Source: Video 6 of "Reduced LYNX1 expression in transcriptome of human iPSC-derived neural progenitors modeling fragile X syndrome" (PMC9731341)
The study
The authors compare neural progenitors made from induced pluripotent stem cells (iPSCs) of male donors with fragile X syndrome (FXS, which lack the FMR1 protein) and of control males. They profile gene expression and test what tissue plasminogen activator (tPA) does in early differentiation, using a neutralising antibody.

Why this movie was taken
It is one of a set of clips of untreated and antibody-treated neurospheres from one control line (HEL11.4) and two FXS lines (HEL70.3 and HEL100.1). The file has no descriptive caption or label, so line and treatment are unsure; from file order it may be HEL100.1 with tPA antibody (200 ng/ml, added after plating). Neurospheres were plated in 6-well plates in medium without mitogens, which allows attachment and differentiation. Single panel, label-free phase contrast (Cell-IQ), so no marker or colour. Recording began 2.5 h after plating, with imaging over about 24 h; the clip has 56 frames, and the frame interval and scale are not given.

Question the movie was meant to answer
How do the neurosphere and its cells' processes behave after plating in this condition, for comparison with the other lines and treatment?

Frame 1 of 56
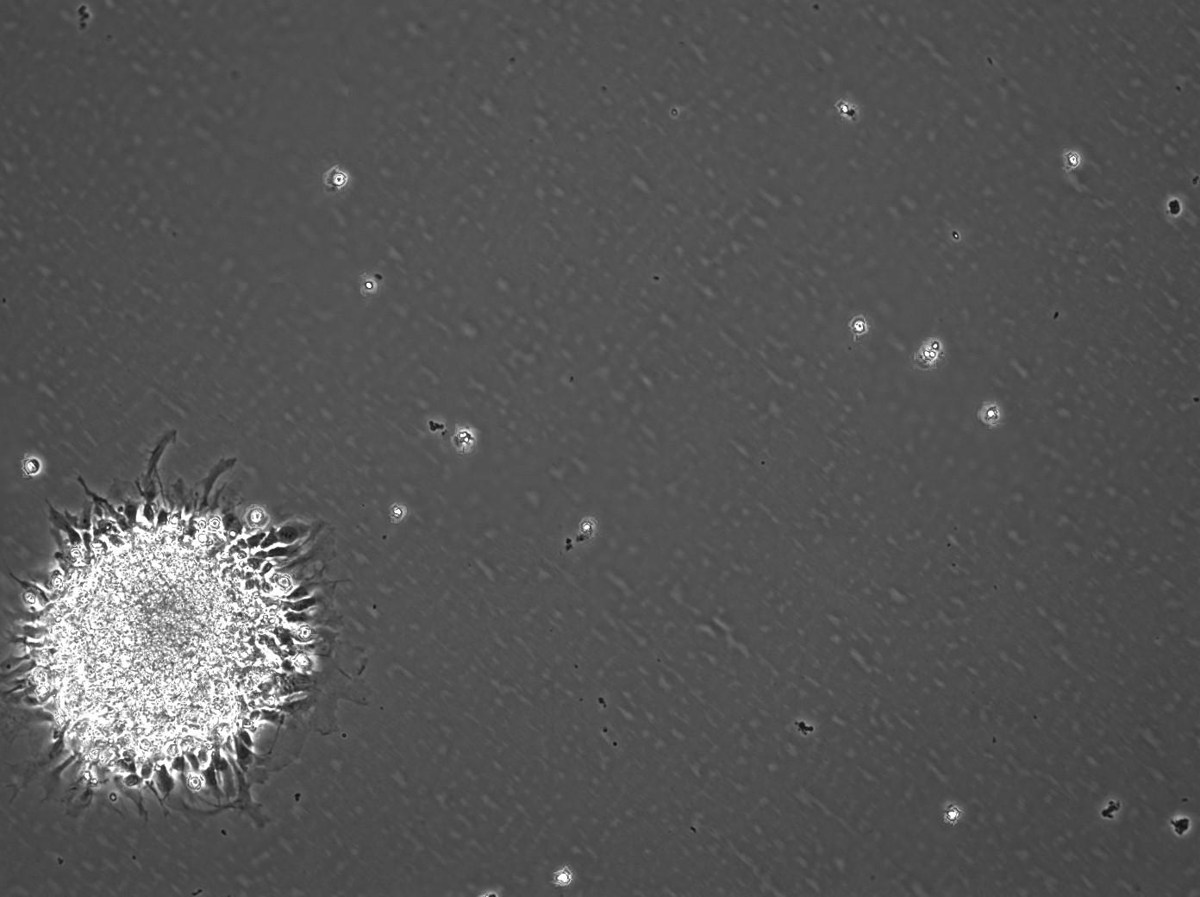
A neurosphere, a ball of human iPSC-derived neural progenitors held together by cell adhesion, has already attached and begun to spread. In suspension, mitogens keep such cells dividing; plated without them, progenitors typically grip the substrate through integrins, push out actin-driven lamellipodia, and later migrate outward as radial glia-like cells and young neurons, the neurons often following glial processes. tPA is a secreted protease that converts plasminogen to plasmin, which cuts matrix and growth-factor precursors, and it can also signal through receptors such as LRP1. Blocking it could therefore alter migration or process growth, and loss of FMR1 protein, an RNA-binding regulator of translation, may change that response. This clip is possibly an FXS line with tPA antibody, but that is unconfirmed.

At about 2.5 h after plating, the core is still a thick, strongly light-scattering mass of packed cells. Around its rim, flattened, phase-dark cells point radially outward, and thin lamellae and a few longer, broad processes reach beyond them onto bare substrate. The cell bodies remain joined to the sphere, so adhesion and protrusion have outpaced migration. The scattered cells nearby are round and bright, so weakly attached or dying. Without labels, the rim cells cannot be assigned to glia or neurons.

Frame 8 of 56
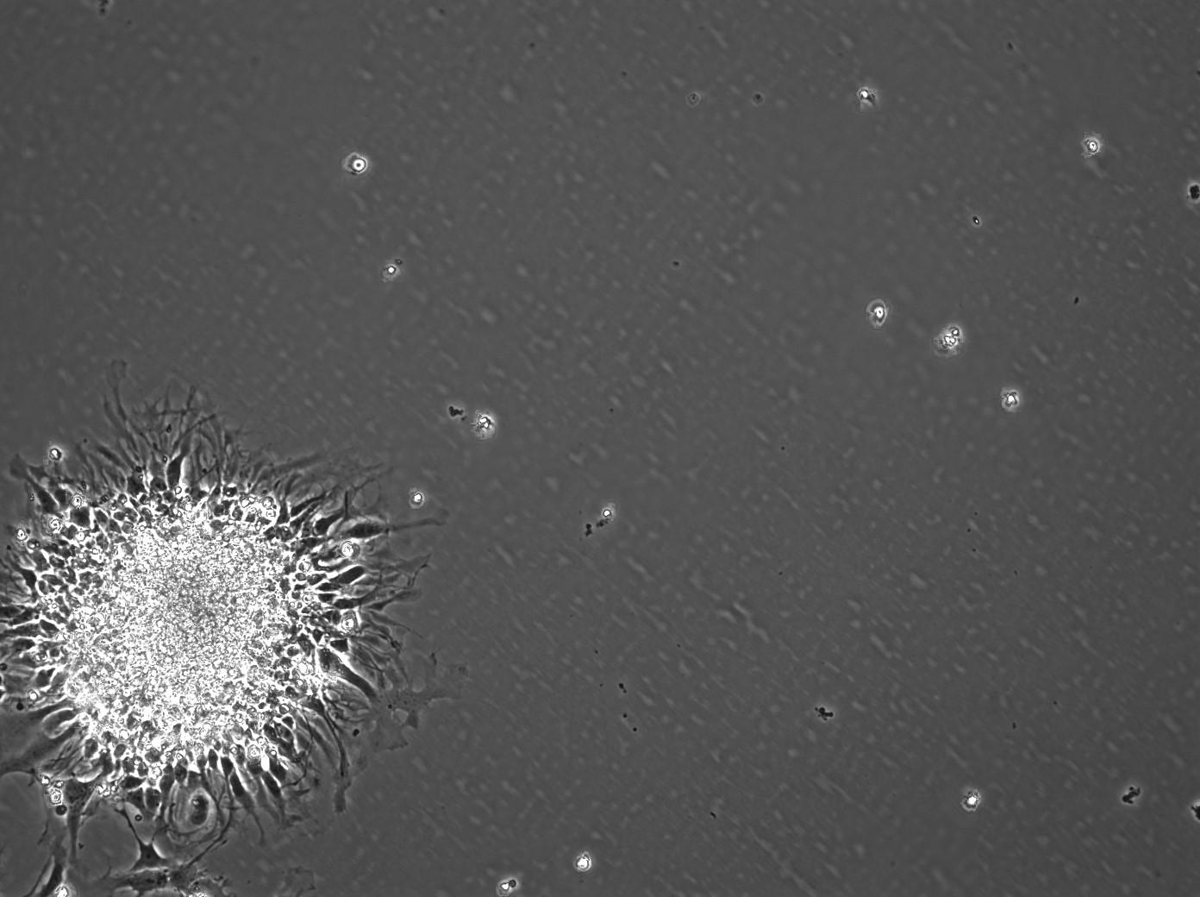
Rim progenitors have moved from first adhesion to radial outgrowth. The halo of separately visible, elongated cell bodies is deeper on all visible sides, and its processes reach farther onto bare substrate, while the core stays thick. Cells are therefore starting to follow their protrusions outward, though most still touch the sphere.

Protrusion is exploratory. The two broad early processes at the upper rim were lost within a few frames and replaced by a dense fan of finer ones, probably through actin turnover and adhesions that failed to mature. On the side facing open substrate, by contrast, a faint lamella persisted and became a broad, branched sheet, with an elongated cell body now lined up behind it.

Flat, multipolar cells now lie just below the sphere and meet its rim, and they seem to have two sources. One pushed a forked process into view from beyond the field's lower edge and then met the rim, so it came from outside, perhaps from a neighbouring sphere. Another lay free between the two shortly after a stalked rim cell had stretched that way, and is probably an emigrant. The isolated round cells have not spread, which supports poor viability or adhesion. Without a matched control, none of this can be attributed to tPA blockade or FMR1 loss.

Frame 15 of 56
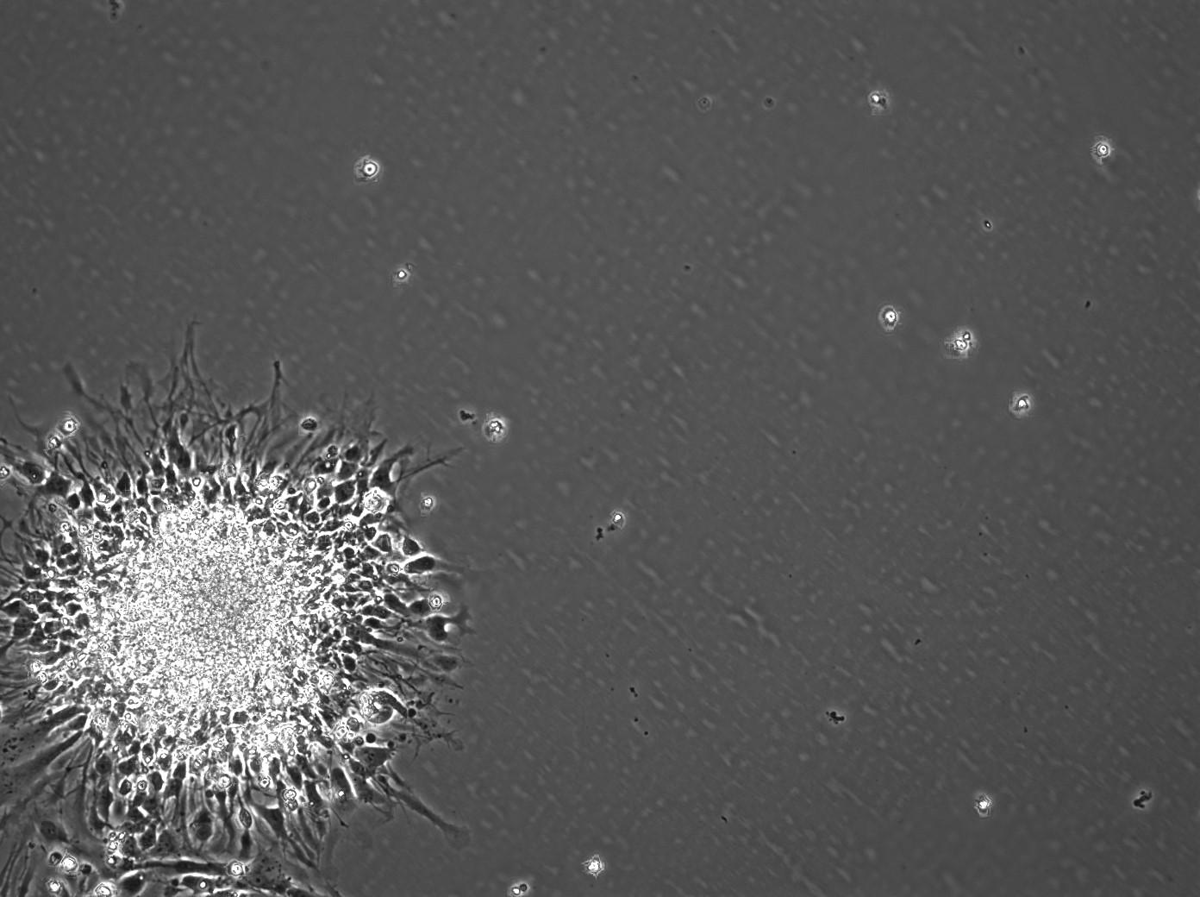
Progenitors are now leaving the packed core in numbers: dark cell bodies that can be told apart lie several deep around much of the rim, most densely on the upper side toward open substrate. The core remains thick, so it is feeding the halo without yet flattening. Processes at the upper rim have lengthened into thin, branching strands, some with small expanded tips, as expected if actin-rich leading tips pull ahead of the somata.

Advance is not uniform. The branched sheet I described as persistent thinned, then collapsed into dark, beaded remnants; the elongated cell behind it became bright and rounded into a curled form. Adhesion failure with contraction, or cell death, would both fit. Just beside it, a long process with a broad tip extended and was still in place at the end.

Below the sphere, the multipolar cells have given way to elongated cells aligned along its edge, perhaps guiding one another by contact. More round, bright cells dot the halo; these could be dividing, detaching or dying.

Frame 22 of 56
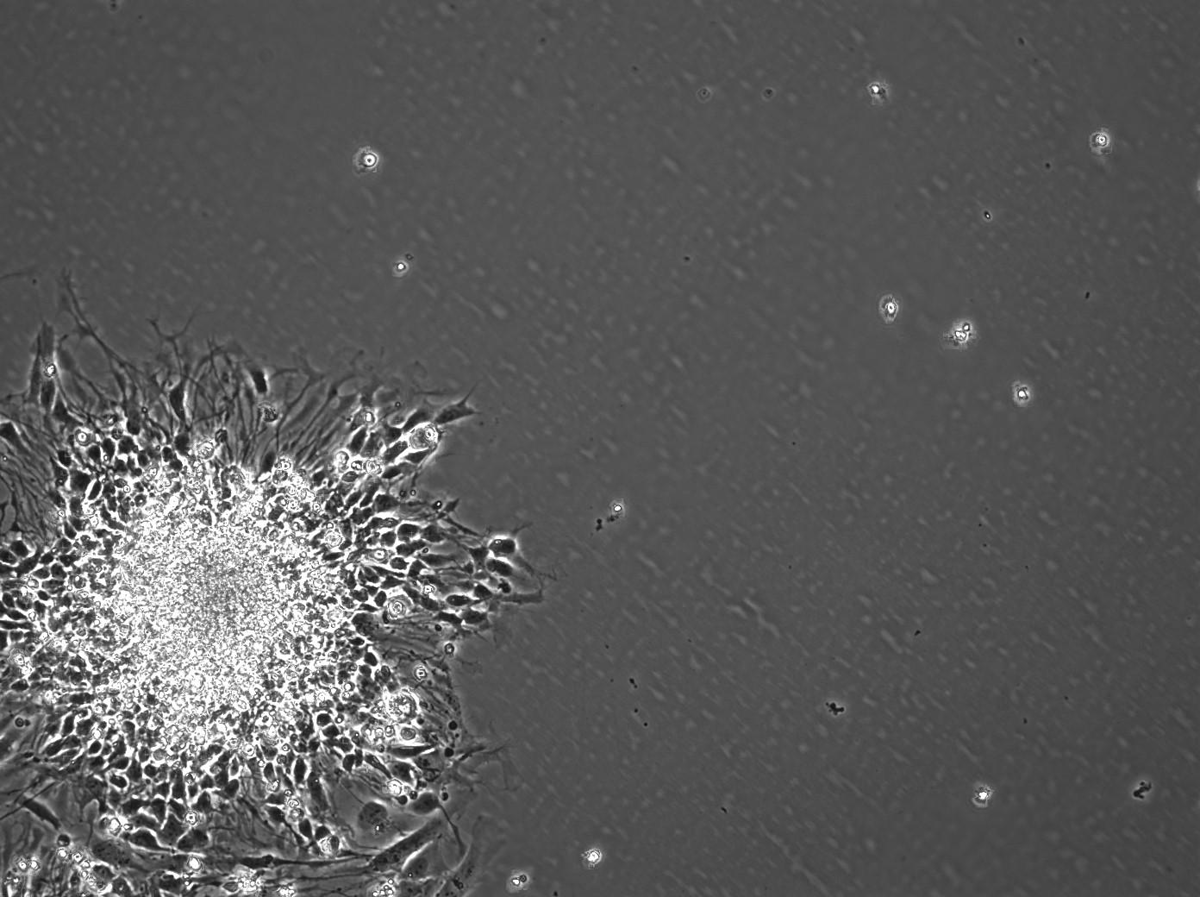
Emigration has become collective and uneven: progenitors now advance in streams. On the side facing open substrate, cell bodies follow one another outward in two lobes, while the rim between and below them is occupied mostly by processes and thin lamellae. Cells in the lobes probably move over one another and share traction through cell contacts, as in chain migration of neural progenitors elsewhere. At the upper rim, a few somata have moved out among the fine processes laid down earlier, supporting the view that processes lead and bodies follow.

Protrusions still fail. The long process at the lower flank lengthened further, then shortened. Broad, flat cells now reach the same place by swinging out of the row beneath the sphere, a row that includes arrivals from outside the field, so this flank may not be purely this sphere's own outgrowth. At one lobe's tip a cell rounded and brightened, then flattened again as it moved outward. The dark body beside it was already there before the rounding, so this was a pair advancing together rather than a division.

The curled cell's site remains a bright, rounded cluster, which favours damage over recovery. The core stays thick, so many cells have yet to leave.

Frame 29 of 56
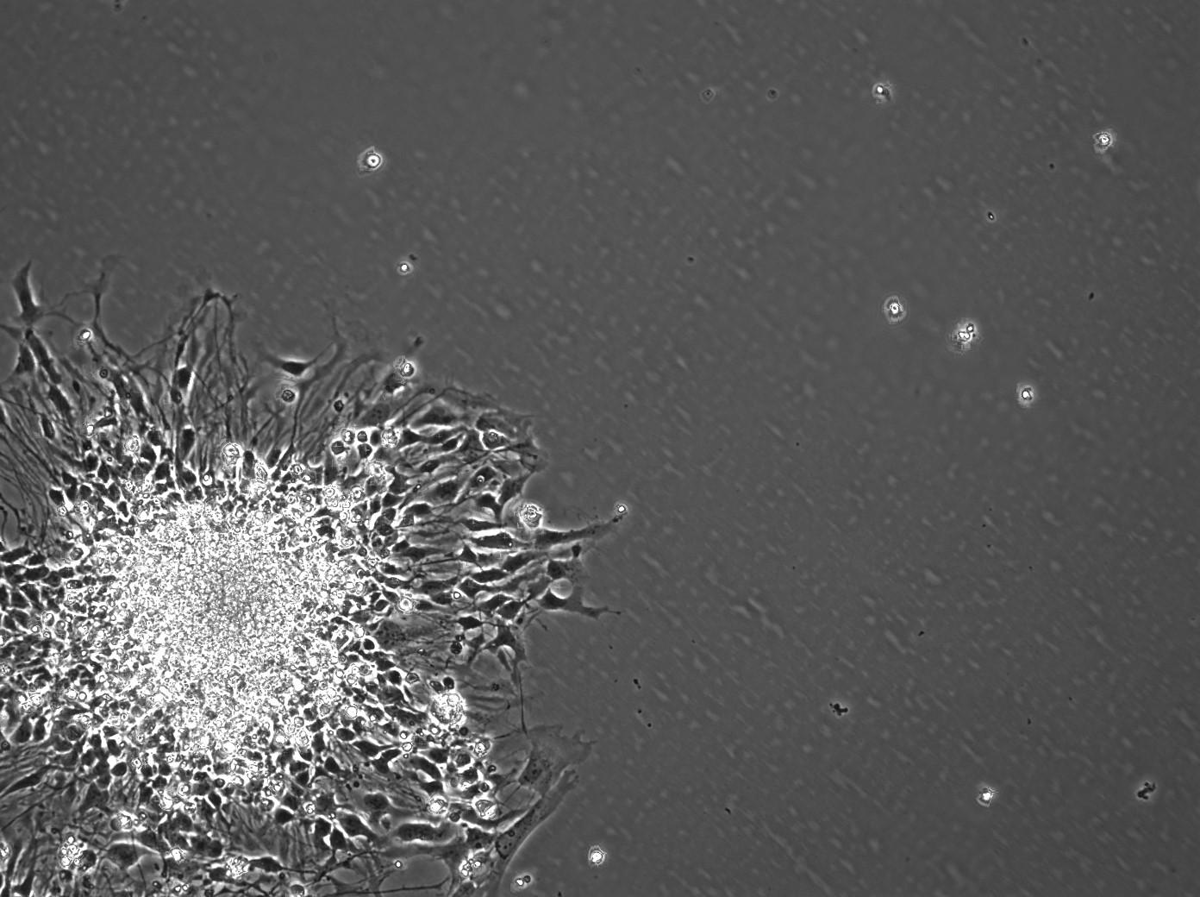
Progenitor streams are broadening into a wider migrating front. The two lobes facing open substrate have nearly merged, and their cells are more elongated and spaced apart, probably because traction at the leading edge draws followers out. The core stays thick and still supplies cells. Below the lobes, the gap remains mostly processes and lamellae, but one lobe cell now sends a thin process across it to large, flat cells on the lower flank, which have advanced behind broad lamellae.

Leading cells probe quickly. One lobe-tip cell threw out a long, thin process that reached a stationary round cell or debris ahead, then lost it within about two frames. A bright, rounded cell was then seen near the process's base; retraction, mitotic rounding or detachment could explain it. A neighbouring elongated cell has since extended to the same target, perhaps coincidentally.

More somata now lie among the upper processes. One rounded briefly and re-spread without a clear division, showing that rounding here need not mean death.

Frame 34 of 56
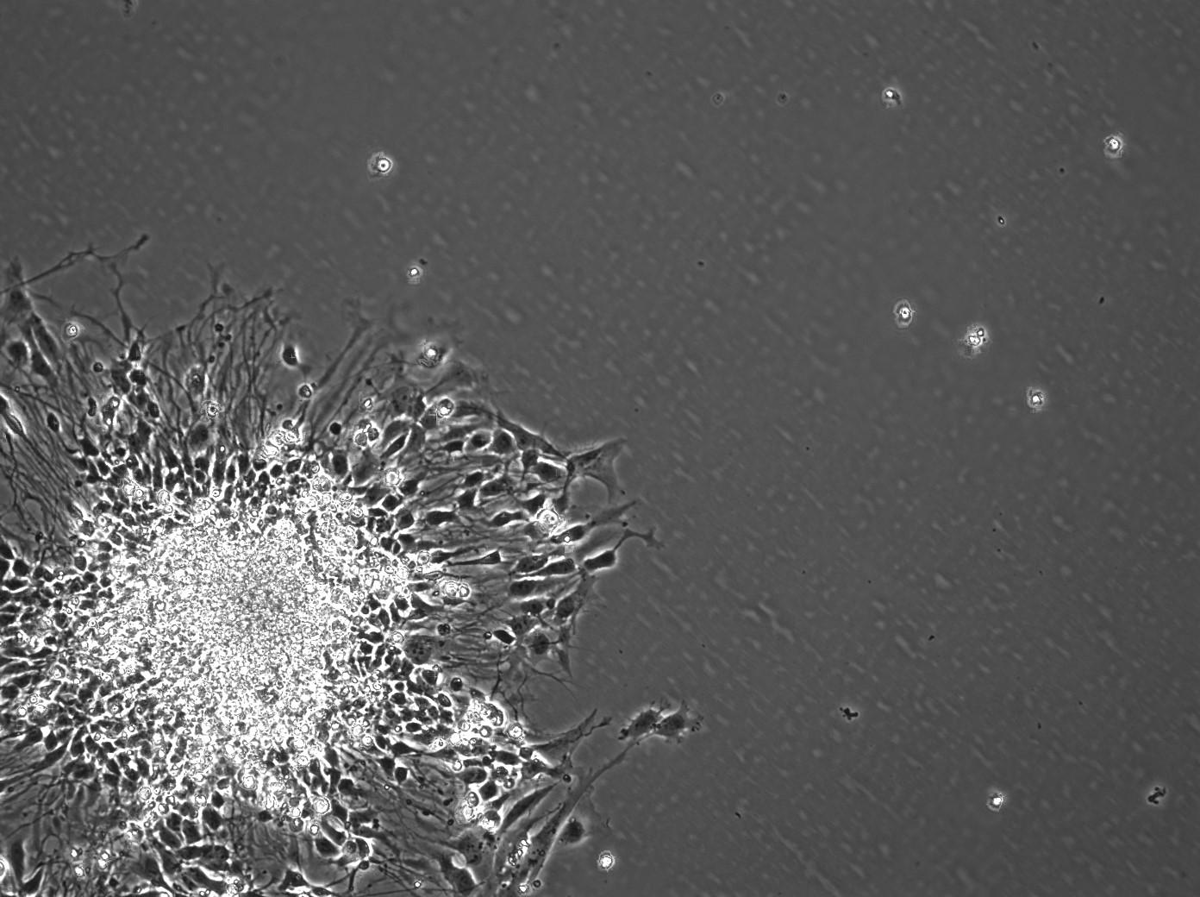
Progenitors at the front are now advancing unevenly, some by committing cell bodies to bare substrate and others mainly by extending processes. The largest move is on the lower flank, where a flat cell narrowed into a spindle behind a broad lamella and pulled outward, with a long process behind it. Two compact dark bodies then appear at its leading end. Division is possible, but the cell was still fully spread one frame earlier (about 26 min, if frames are even), so a second cell hidden beneath it fits at least as well. The earlier process bridging the gap to this flank drew back, so that contact was transient.

The elongated cell that reached the round body ahead of the front has captured it. The body slid back along the process, most of the way in about two frames, and now sits on the soma, which hardly moved. This resembles rearward transport of beads bound to lamellipodia, driven by actin flow (PMC5299216), and suggests the target was debris or a dead cell.

At the upper lobe's tip, a forked protrusion narrowed as the soma came forward, then re-formed as a broader fan. Not all emigrants keep their hold: one bipolar cell among the upper processes became compact and dark and has not re-spread, consistent with lost adhesion or early damage. The core remains thick but more irregular at its edge.

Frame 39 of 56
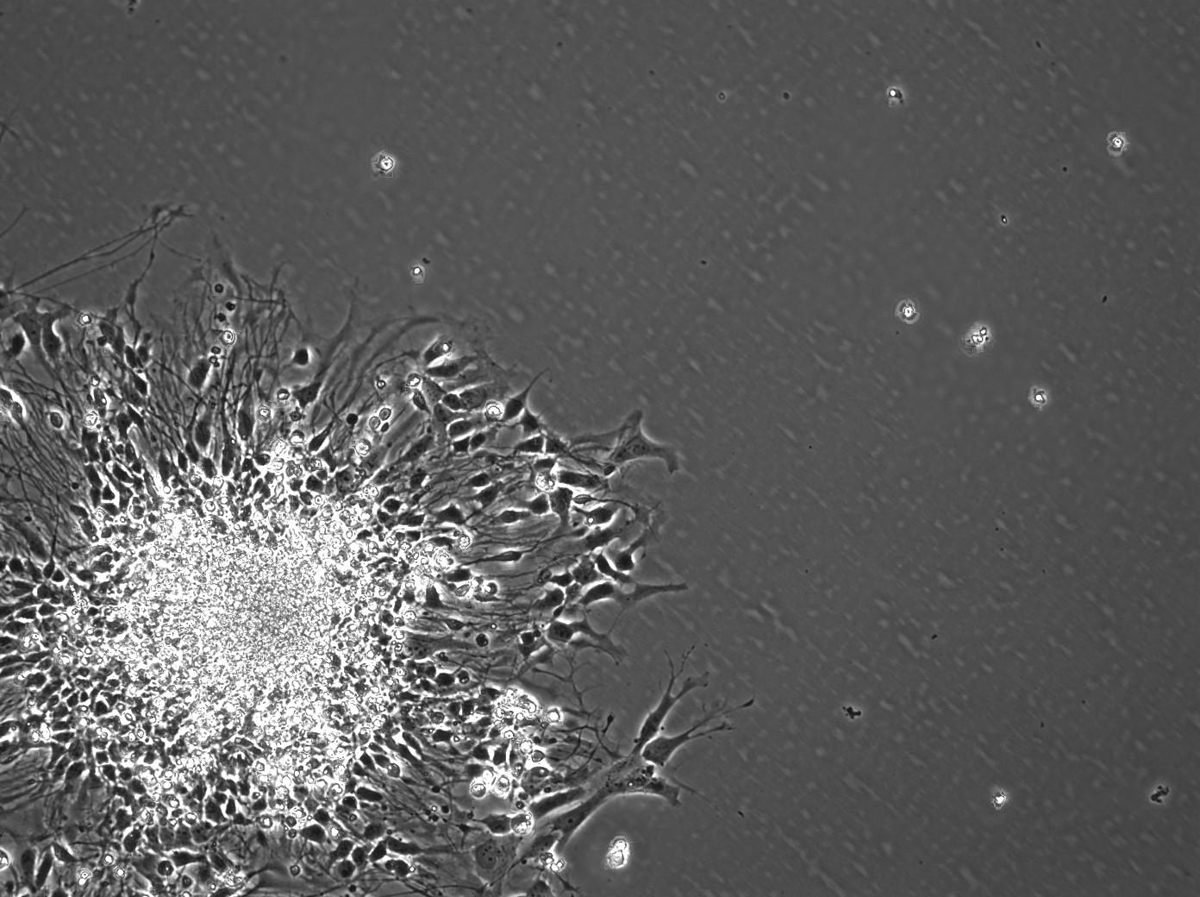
Progenitors at the front are converting protrusion into cell-body movement. At the upper lobe's tip, the cell behind the fan-like lamella has carried its flattened soma outward and re-formed broad, pointed protrusions ahead of it. That supports the lamella as a traction site, while thin strands still connect the cell to its followers.

On the lower flank, the paired bodies at the spindle's leading end re-spread and separated into two elongated cells with branched tips, probably testing several adhesions before choosing a direction. A rounded, bright cell appeared beside them one frame before the end, then was gone from that site. A broad, flat cell now lies there, and a second bright body now touches the long-stationary round one just outside. Detachment and resettling would fit, but re-spreading or division remain possible.

Branched processes again reach into the gap toward this flank, but few bodies have followed. The compact, dark cell among the upper processes still has not re-spread; its outline is smooth and unbroken, so a quiet, weakly attached state is as possible as damage. The core remains thick, so emigration is far from exhausting it.

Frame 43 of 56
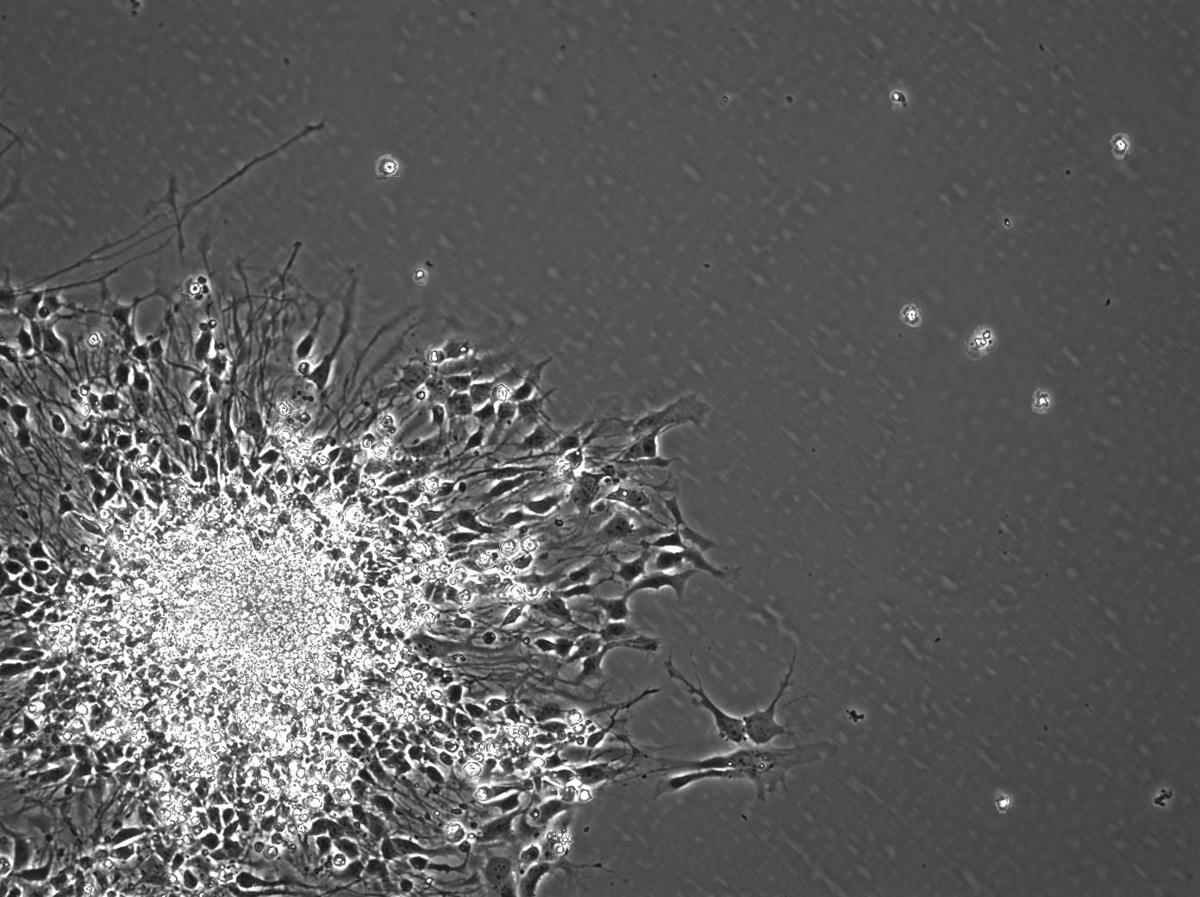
Progenitors on the lower flank are completing the switch from anchored outgrowth to cell-body migration. The broad, elongated bodies that tied this group to the halo moved outward and their rears thinned, leaving a small cluster of spread cells on bare substrate, linked back by only fine strands. Rear release probably combines actomyosin contraction with adhesion turnover. The bright, round material just outside first drew up against the group, beside a compact dark cell. That dark cell stayed and lengthened into the cluster's trailing member, while a bright, round cell, probably from the same material, then appeared nearer the halo and ended at its rim still round. It did not visibly re-spread.

At the upper rim, a thin process lengthened by stages far beyond the halo, ending in a small expanded tip; the last step, within one frame, was the longest. Its straight, outward growth with no soma following suggests a growth-cone-led neurite, though radial glia-like processes remain possible without markers.

The open-side front advanced modestly as its cells reshaped their lamellae. Among the upper processes, a second cell moved up beside the compact, dark one, which has itself begun to elongate, so that cell was not irreversibly damaged. The core remains thick.

